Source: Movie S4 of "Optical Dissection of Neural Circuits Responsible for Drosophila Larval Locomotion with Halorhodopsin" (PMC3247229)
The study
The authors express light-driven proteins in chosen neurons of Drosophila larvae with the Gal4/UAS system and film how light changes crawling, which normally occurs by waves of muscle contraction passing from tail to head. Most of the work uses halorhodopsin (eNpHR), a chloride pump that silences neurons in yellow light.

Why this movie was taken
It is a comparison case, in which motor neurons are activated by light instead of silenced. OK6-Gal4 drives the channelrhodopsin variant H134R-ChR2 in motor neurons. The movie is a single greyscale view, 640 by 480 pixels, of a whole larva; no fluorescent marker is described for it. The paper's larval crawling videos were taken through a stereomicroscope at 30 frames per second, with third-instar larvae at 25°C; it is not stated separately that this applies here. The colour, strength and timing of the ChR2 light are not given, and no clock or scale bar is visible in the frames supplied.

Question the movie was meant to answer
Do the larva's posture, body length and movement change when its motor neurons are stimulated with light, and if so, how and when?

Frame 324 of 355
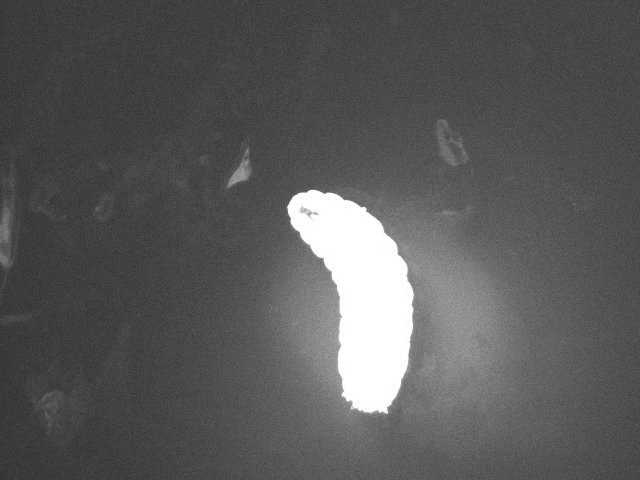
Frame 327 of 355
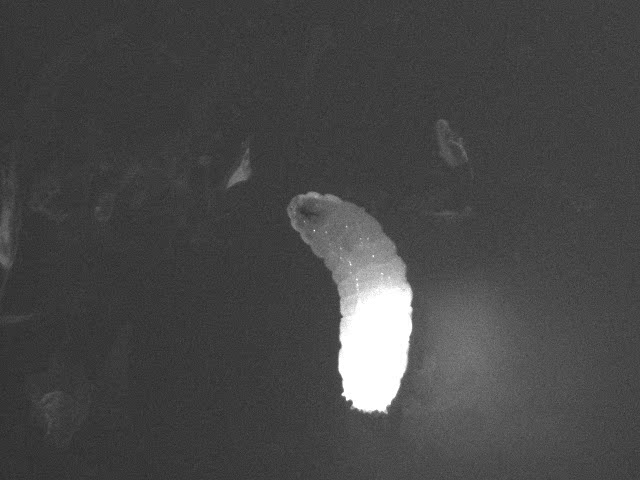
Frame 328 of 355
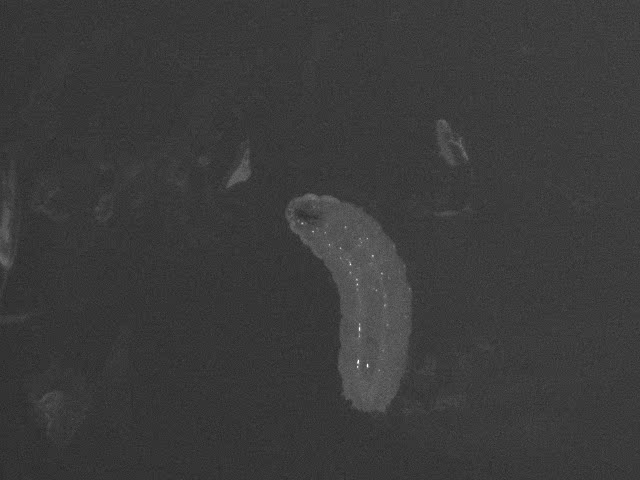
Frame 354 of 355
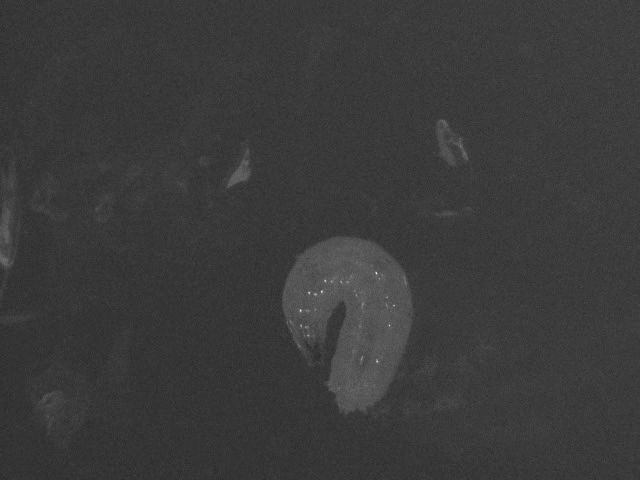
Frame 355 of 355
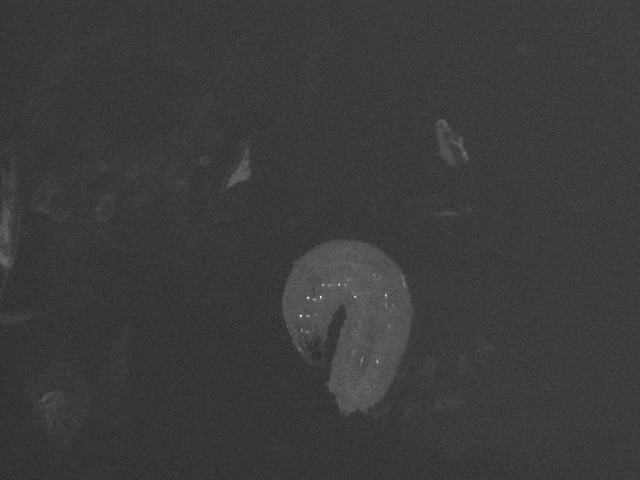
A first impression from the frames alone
Release from light ends in a tight U-bend to the side already favoured before the light. Seen: about 0.1 s after the light leaves, the front swings quickly to the inner side and the body closes into a U, much tighter than the roughly right-angled turn at frame 222. The tail pivots into the curl and no stride follows. Inference: several processes fit: an interrupted turn resuming from a stored left-right bias, rebound of circuits or muscles after forced activity, proprioceptive feedback from the contracted wall, or a C-shaped escape reaction to strong light or contraction. Passive recoil alone would straighten the body. The direction is also away from the bright patch beside the outer flank, so light avoidance is confounded with turn memory.

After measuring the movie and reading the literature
Larva bends further left after forced contraction
In one filmed fly larva, light clamped the muscles in the middle of a left turn; the animal began bending left again slightly before the light went off, and ended in a U about twice as sharp as the turn that had been interrupted, for reasons the movie cannot settle.

This is one larva and one light pulse. The tests needed to name a cause (repeated pulses, both turn sides, beam on either side, no-retinal and ChR2-free controls) cannot be run on this paper's movies, so the cause stays untested.

What is seen: a larva with channelrhodopsin in its motor neurons bent its front right, then swung it left, when the light arrived. The light drove a whole-body contraction that partly opened the bend, and the animal later curled left into a U. The left bend was 87 degrees at frame 222, 47.6 +/- 0.8 during the late light (frames 296-312) and 184 at frame 355. Stage drift is negligible during the hold and no splice is present at light-off.

Two measurements change the first reading. Bending restarts under full light, from 46 degrees at frame 312 to 55-57 at frames 322-324, while the light starts to leave at frame 325; a second midline and the outline agree. The swing afterwards is not faster than the larva's own cast: 7.6 against 7.65 degrees per frame.

Against my reading: the early restart is only 6-10 degrees, and most of the bend follows light-off. The speed match depends on window (5.5 over a longer one), and both windows hold a midline jump. The two midlines differ in absolute angle, and the body is saturated under light. The final bend is twice the interrupted one. Casts usually alternate sides, yet this one did not.

The best account, inferred at about 50%, is an ordinary left turn that resumes or is re-issued as the forced contraction weakens and ends. Turns above 90 degrees by asymmetric anterior contraction are known (PMC3156121). No memory is needed, since left curvature survived the light. Light avoidance remains a serious rival (about 25%): the agar glow is brighter on the outer right side and the light edge withdraws to the lower right. After-effects of forced contraction and a nociceptive C-bend are less likely; passive recoil is rejected.

None of four other movies tests this: none uses ChR2 and none has a light-off in a bent larva. In the source passages S4 illustrates accordion-like contraction only, and Fig 3, the one figure opened, concerns halorhodopsin. Confined larvae with the same ChR2 variant simply elongate after light-off (PMC4971487).

Verdict: a real single event of known turning movement, with a same-side, tighter bend after interruption as the only new detail. It does not show turn memory.

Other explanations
1. Avoidance of strong light, away from the brighter or last-lit flank: about 25%. For: brighter glow on the outer right, edge withdraws to lower right; larvae avoid blue/violet/UV light (source paper). Against: left was taken before the light. The glow is agar scatter, so true beam centre is unknown. Fully confounded in this one event; wavelength for S4 is not given.
2. Rebound or proprioceptive after-effect of the forced contraction, exaggerating an existing bend: about 13%. For: twice the interrupted bend; fast phase follows light-off. Against: onset precedes light-off; symmetric activation gives no side without the residual bend.
3. Nociceptive C-bend (abstracts only): about 8%. For: tight C. Against: slow onset, ordinary cast speed, no roll before the film ends, though the film ends after 28 frames.
4. Passive recoil: about 2%. Bend grows past both held and pre-light values.
5. Artefact: about 2%. Drift near zero in the hold, no splice, post-light frames unsaturated. Saturation could shift angles by several degrees at the light edge, similar in size to the early restart, but not the trend within the lit frames or the final U.

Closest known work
Nearest: PMC3156121 (passages opened): asymmetric anterior contraction makes head sweeps; turns divided at 90 deg; several sweeps in succession. Same kind of movement. Left as new: a same-side bend, twice as tight, following optogenetic interruption, in one animal.
PMC4971487 (passages opened): OK371>H134R-ChR2 third instars contract under 5 s OLED pulses and relax to the elongated state after light-off. Same: ChR2 motor neuron activation and release. Differs: confined, outstretched larvae, head-tail distance only; no match for 'bend' or 'turn'.
PMC5507455 (passages opened): light-spot avoidance with one or more casts, second cast generally larger, direction usually alternating. Differs: same side here.
PMC6636753 (passages opened): mechanical model with spontaneous large bends and stored transverse energy; theory.
PMC13183466 (keyword look only): optogenetic assay in unrestrained larvae; no match for bend or curl.
PMC6029800, PMC5869015, PMC3748116: listings only, not opened.

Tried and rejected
Three midlines: per-row thresholds failed on the lit halo; geodesic level sets underestimate tight bends; skeleton with tip extension was used. Left out: frames before about 200 (food debris touches the head), the bad fit at frame 223, mixed-light frames 224-227 and 325-327. Splice or stage movement at light-off: looked for, not found. Light-off in a bent larva in other movies: none found. First reader's 'begins about 0.1 s after light leaves': rejected. 'Passive recoil would straighten': agreed.

